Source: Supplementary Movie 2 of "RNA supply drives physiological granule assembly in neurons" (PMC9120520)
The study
The authors use cultured rat hippocampal neurons to ask how granules containing the RNA helicase DDX6 behave as neurons mature and when synaptic activity or RNA availability is altered.

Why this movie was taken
It follows granules live while NMDA receptors are stimulated and after the drug is removed. A hippocampal neuron, 16 days in vitro, transiently expresses GFP-DDX6 (DDX6 fused to GFP). The display is inverted grey, so darker means more GFP signal. Each frame is a maximum projection of a spinning-disk z-stack (1 µm steps) spanning the cell body. Left panel: 100 µM NMDA; right panel: wash-off. Each panel has its own clock (minutes:seconds), starting at 00:00; frames seem to be about 30 s apart. The green border appears to mark the panel currently playing, left first, then right; this is inferred from the frames. The boxed region is enlarged in the lower left inset. Arrowheads mark individual granules the authors follow. Scale bar 10 µm.

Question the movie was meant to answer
Do GFP-DDX6 granules change during NMDA treatment and after its removal, and if so, how?

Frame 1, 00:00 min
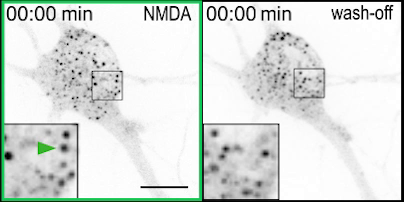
This hippocampal neuron packs part of its DDX6 into RNA granules in the cell body. DDX6 is a DEAD-box RNA helicase that, in other work, binds partners such as 4E-T, represses translation of bound mRNA and helps build P-bodies (PMC5291280). Such granules usually have no membrane, so they persist only while RNA and protein keep binding and exchanging with the soluble pool. That makes their size and number a possible readout of how much untranslated RNA is available.

NMDA opens synaptic and extrasynaptic NMDA receptors and lets calcium in. A 3-minute pulse of 50 µM is enough to trigger lasting plasticity signalling in similar cultures (PMC10847504), so 100 µM kept on for many minutes is a strong stimulus that may also stress the cell. Calcium-dependent kinases and phosphatases could then alter translation and granule binding. Granules might dissolve and release mRNA, or grow as mRNAs leave ribosomes; wash-off tests reversibility.

At the start of NMDA recording, dozens of distinct GFP-DDX6 granules, mostly under 1 µm, fill the soma above a fainter soluble pool; roughly a seventh of the somatic signal sits in granules. They surround a paler area that is probably the nucleus, while the thick dendrite holds mostly diffuse protein. The arrowhead marks one compact granule among separate neighbours. GFP-DDX6 is added to the native protein, so expression level may influence this baseline. The wash-off panel is a later state, not yet playing.

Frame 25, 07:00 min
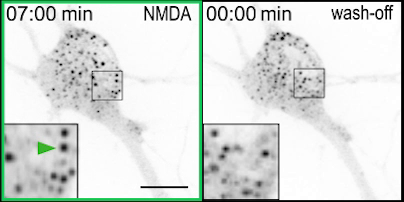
Seven minutes of NMDA have not dissolved the neuron's DDX6 granules, but the neuron has begun to lose them at one end. The marked granule and its upper neighbour hold their places and their GFP-DDX6, and one granule in the lower group becomes stronger while tiny ones beside it fade. Across the soma the share of signal held in granules slips only slightly, from about 15% to 13%, while the soluble pool rises by roughly a tenth. That fits a small net release of DDX6 from granules, perhaps as calcium signalling loosens RNA–protein binding.

The loss is local. Where the soma narrows into the thick dendrite, an arc of granules loses more than half its GFP-DDX6 over the first 5 minutes, while one granule there becomes prominent and faint puncta emerge in the bulge of the proximal dendrite. Local disassembly could explain this, but so could granules leaving the imaged depth. NMDA can swell cultured neurons (PMC3758302), yet this soma's outline barely changes.

The granules also hardly move. Their pattern stays almost superimposable over 2 minutes, whereas an untreated, younger neuron in another movie of the study reshuffles its granules on this scale. Calcium entry may have stalled transport, as it does for mitochondria through Miro1 (PMC2670979).

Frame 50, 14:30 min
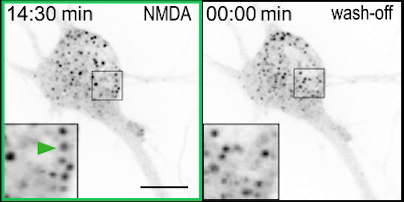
The neuron now begins to take apart some of its established DDX6 granules, one by one. The marked granule stays compact until about 9:30, loses roughly half its GFP-DDX6 by 12:30, then lingers as a pale, broader remnant. The single prominent granule at the dendrite base also weakens.

Loss is selective: the dark granule across the boxed area persists, the compact pair beside the nucleus is unchanged, and a faint one just below the marked granule becomes more distinct. At the pole beyond the nucleus, granules even gain GFP-DDX6. Uniform bleaching cannot explain this, and the total somatic signal does not fall. A granule shifting between 1 µm optical planes, or a slight tilt of the soma, could still pale one end and darken the other.

The delay and partial loss suggest that calcium signalling gradually weakens RNA–protein binding, perhaps through kinases or phosphatases, so DDX6 leaves faster than it rejoins. Granules may differ in RNA content or partners, and so in stability. Whether their mRNAs enter translation is not visible here.

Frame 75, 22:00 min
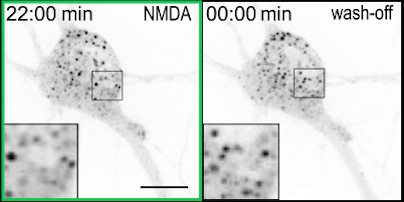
The neuron finishes dismantling the marked granule and takes its neighbours with it, so loss under NMDA has spread along this edge of the soma. The pale remnant fades in place, mostly between 15:30 and 18:30, and merges with the soluble pool by about 20:30. The granule above it and those at the bottom of the group lose most of their GFP-DDX6 over the same minutes, with no visible fusion or departure. That fits DDX6 dispersing into the cytoplasm, probably because calcium signalling keeps weakening the contacts that hold it.

Loss now also reaches two compact granules beside the nucleus, just outside the boxed area. They had been steady for over 16 minutes, then fade from about 17:00 and have lost around 40% of their GFP-DDX6 by 22:00.

The response remains selective. The dark granule across the boxed area is unchanged, a close pair beside the lost ones is still distinct, and granules at the pole beyond the nucleus are darker than at the start. Survivors may hold more RNA or more stable partners. Faint puncta appear near the top of the boxed area, so some assemblies may be forming or moving in while others dissolve. Because one end of the soma loses and the other gains, a tilt or depth shift could contribute to both.

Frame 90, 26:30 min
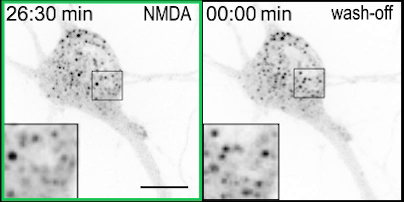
The neuron keeps dissolving granules, and the close pair that was still distinct at 22:00 now goes too. The lower member loses most of its GFP-DDX6 from about 22:30 to 24:00, while the upper one pales more slowly and is only a faint spot by 26:30. Both fade roughly in place without merging, which fits DDX6 leaving faster than it rejoins. The two granules beside the nucleus keep fading too, and one now has about a third of its starting signal. Several granules along the far edge of the soma also weaken after about 23:30, so the loss is not confined to the marked group. By now the granule share of somatic GFP-DDX6 has fallen by about a quarter, from 15% to 11%.

The dark granule across the boxed area barely changes, the faint puncta near its top become a little clearer, and a large granule at the pole beyond the nucleus is about twice as dark as at the start. Survival may therefore reflect slower loss in some granules, perhaps because they hold more RNA or tighter partner contacts. Focus is a growing concern: the thin neurites beside the soma sharpen and look more separate over these last minutes. A depth shift probably adds to some late losses and to the puncta coming into view.

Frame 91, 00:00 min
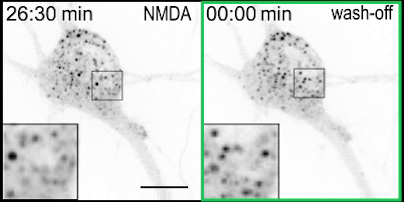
The neuron enters wash-off with about the same share of GFP-DDX6 in granules as at the end of NMDA, about 12%, so nothing here yet shows recovery. Nothing changes within either recording; only the active panel switches, so the comparison is between the end of NMDA and the first wash-off image. The length of the unrecorded gap is unknown, but much of the granule pattern in the soma still matches after a shift of under 1 µm, so these are largely the same granules.

The soma keeps many granules, including a dense group at the pole beyond the nucleus, and its outline is similar, with no obvious collapse or gross swelling. The granule that outlasted NMDA across the boxed area is still there, though dimmer in this image, and the two beside the nucleus remain pale. Most of the compact granules now striking in the box, a close pair and a dark one near the soma edge, lie in a region where late NMDA showed only faint puncta. DDX6 could be reassembling there, but the box covers a slightly different area and neurites low in the culture are in sharp view, so a different focal plane is the simpler explanation. This is the baseline: growth or new granules from here would support reversibility.

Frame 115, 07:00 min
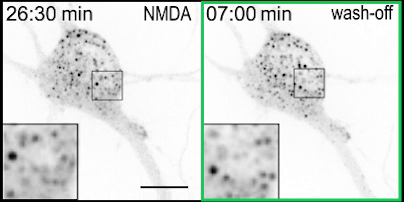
After wash-off the neuron begins to return GFP-DDX6 to its granules, most clearly beside the nucleus. The two granules there that had faded during NMDA darken again at the same place, mainly from about 3:00 to 4:00, and regain roughly their original signal. A granule grows at the dendrite base from about 4:30, and others strengthen in the proximal dendrite bulge. Over seven minutes the granule share of somatic signal rises from about 12% to 13–14%, while total somatic signal hardly changes. Falling calcium probably lets DDX6 rebind repressed mRNA, and refilling in place suggests that a scaffold or RNA core outlasted the loss of DDX6.

The first two to three minutes need caution. The dark granule that survived NMDA returns to its earlier intensity within 1:30, the dark granule near the soma edge almost vanishes, the close pair pales, and the neurites beside the soma lose sharpness. Together this looks like a focus change rather than a fast granule response. The close pair keeps fading to near nothing by 7:00, so some dispersal may be real.

Granules also move more than under NMDA, and a new pair becomes distinct near the edge around 03:30 to 04:30. Renewed transport could bring granules together or into view; I see no clear fusion.

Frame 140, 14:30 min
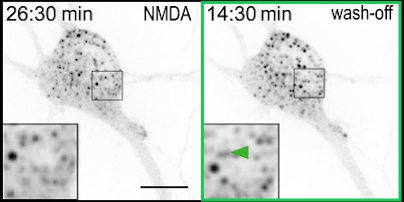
The neuron now seems to assemble new GFP-DDX6 granule material where there was almost none. The arrowhead site is nearly blank around 09:30, then a faint streak appears by 12:00 and strengthens through 14:30. This slow build-up in place, with no granule seen travelling in, fits DDX6 condensing from the soluble pool, probably with mRNA that is repressed again as calcium signalling subsides. The signal is still weak and elongated, so it may be two unresolved granules or one rising into the imaged depth.

Existing granules also gain: the dark one below the arrowhead enlarges slightly, several at the pole beyond the nucleus darken, and one in the proximal dendrite bulge becomes prominent. Yet the granule at the dendrite base, whose sharpening I counted as a gain, pales after about 10:30, and one of the lower edge pair fades by 14:30. Recovery therefore looks more convincing but remains granule by granule, with turnover continuing.

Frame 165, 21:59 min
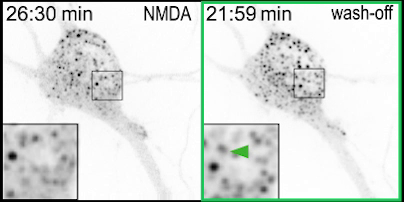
The neuron keeps the newly assembled material at the arrowhead site and gradually draws it into a more granule-like form, though not steadily. The streak narrows to a compact spot by 18:30, blurs and lengthens again around 19:30 to 21:00, and is a modest, slightly oval granule by 21:59. Persistence for over seven minutes makes real assembly more likely than a passing focus change. The rounding could reflect liquid-like relaxation or two small granules coming together, but fusion is not resolved, and the flicker shows its GFP-DDX6 content is not clearly rising.

Elsewhere, the large granule below the arrowhead stays stable, while near the top of the boxed area two granules draw close together and a neighbour pales after 19:30. The prominent granule in the dendrite bulge dims around 20:00 to 20:30 but recovers most of its signal by 21:30. One of the pair beside the nucleus likewise fades by about 15:30 to 17:00 and then returns while its partner holds steady. Probably, falling calcium has restored conditions that allow granules to form and persist, yet granules dim and refill individually. Across the soma the granule share still edges up, to about 15–16%, so recovery continues but is not a uniform regrowth.

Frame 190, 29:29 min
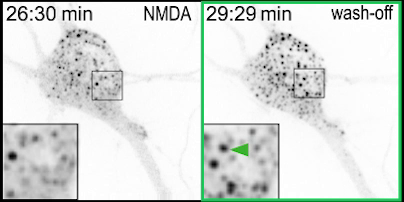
The neuron turns the arrowhead assembly into a dark, compact GFP-DDX6 granule, and does so abruptly. The granule stays modest for most of this interval, dips by about a third around 25:30, recovers by 26:30 to 27:00, then nearly doubles in signal between 29:00 and 29:29. Gradual assembly from the soluble pool would not be expected to jump like this. A faint neighbour just above it remains visible, so fusion is not shown. The lower cluster changes shape in the same half-minute and the image-to-image change is the largest of the wash-off recording, so part of the jump could be granules shifting into better view.

Along the lower part of the box, small granules gather from about 22:30 and darken sharply at 27:00, ending as a larger, irregular cluster and a close group near the soma edge. Their crowding suggests that granules, mobile since wash-off, meet and stick. The large granule below the arrowhead stays stable, while one toward the soma edge pales at the end and the dendrite bulge granule weakens from about 26:00 and only partly recovers. Across the soma, more granules are distinct and their share of GFP-DDX6 reaches about 18%. Probably repressed mRNA is again supporting DDX6 condensation, although single granules still gain and lose.

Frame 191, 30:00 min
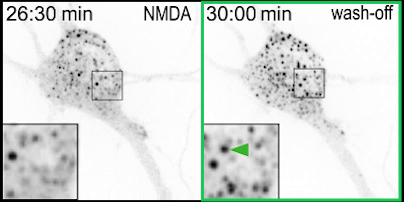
The neuron holds its reassembled granules through this last half-minute, with no change larger than the usual flicker. The arrowhead granule stays dark and compact, so its late gain was not a single-frame fluctuation, though 30 seconds cannot show that it is now stable. The large granule below it, which also outlasted NMDA, and the cluster along the lower part of the box persist.

Compared with the end of NMDA, the soma now shows more dark, distinct granules, and their share of somatic GFP-DDX6 has risen from about 12% to 18%, above the starting 15%. Diffuse GFP-DDX6 is about a tenth paler, while total somatic signal matches the start of wash-off. That fits DDX6 moving from the soluble pool back into granules, probably on mRNAs repressed again as calcium signalling subsides, and bleaching within wash-off is unlikely to explain it. Focus could still contribute, because small blur strongly lowers the measured share.

The return is uneven. The pole beyond the nucleus exceeds its starting level and the granules beside the nucleus are restored, but the dendrite base regains only about half. Overall, this one neuron supports slow, selective granule loss during NMDA and recovery after wash-off. Without a matched untreated control, some of this could be ordinary turnover.

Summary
DDX6, an RNA helicase linked to mRNA repression, forms membraneless granules in this neuron's soma. They persist only while RNA–protein binding and exchange with soluble protein balance. During NMDA the share of somatic GFP-DDX6 in granules falls slowly from about 15% to 11%, while the soluble pool rises slightly and total signal holds. Granules at the dendrite base go first, within about 5 minutes. The marked granule holds until 9:30, loses half its signal by 12:30 and is gone by about 20:30. Two beside the nucleus fade from 17:00 and a close pair from 22:30, while other granules survive or even gain at the opposite pole. Calcium-driven signalling probably weakens granule binding, although neither calcium nor translation is shown.

After wash-off the granule share climbs from about 12% to 18%. The granules beside the nucleus refill in place by about 4 minutes. New material appears at the arrowhead site from about 12:00, stays modest, and becomes a dark granule at 29:29 and 30:00. The dendrite base recovers only about half. No fusion was clearly resolved.

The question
Yes, the granules change. During NMDA, individual granules lose GFP-DDX6 slowly and selectively: compare NMDA 00:00 with 22:00 and 26:30, where the marked granule and many near the dendrite base are gone but a dark neighbour remains. After wash-off, granules regain or build GFP-DDX6 unevenly: compare wash-off 00:00 with 7:00 and 30:00. The granule pattern can be matched across the gap, so some recovery is refilling at the same sites, best seen beside the nucleus, and some is new assembly. Bleaching does not explain the rise, but a focus change around the switch affects late NMDA and the first two to three minutes of wash-off. Fixed-cell work also reports less DDX6 clustering in cell bodies after NMDA (cited in PMC10847504). An untreated 11-day neuron in another movie of the study kept its granules for two hours, but its granule share also wandered by tens of percent. One neuron without a matched control leaves NMDA's causal role and the size of the effect unsettled.

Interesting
Granules differ in stability. The dark granule across the box keeps its signal through NMDA and is still present at 30:00, while similarly compact ones nearby dissolve, perhaps because it holds more RNA or tighter partners. I am fairly confident of the difference, not its cause. Photobleaching recovery of single granules, then RNA FISH and partner staining, would test it.

Granules nearly stop moving during NMDA and move more after wash-off, closer to the untreated neuron. Calcium stalls mitochondria through Miro1 (PMC2670979), so a similar arrest of granule transport, or loss of ATP, is possible. Confidence is moderate, since image quality could contribute. Tracking granules with calcium imaging and an ATP sensor would test it.

Loss is regional. Granules thin out at the dendrite base and later beside the nucleus, while the pole beyond it gains. Local calcium or granule relocation could explain this; so could tilt, so confidence is low to moderate. A volume marker and finer z-steps would separate these. DDX6 also shifts from soma to dendrites after NMDA in other work (PMC10847504), but the total somatic signal here shows no clear fall during NMDA.

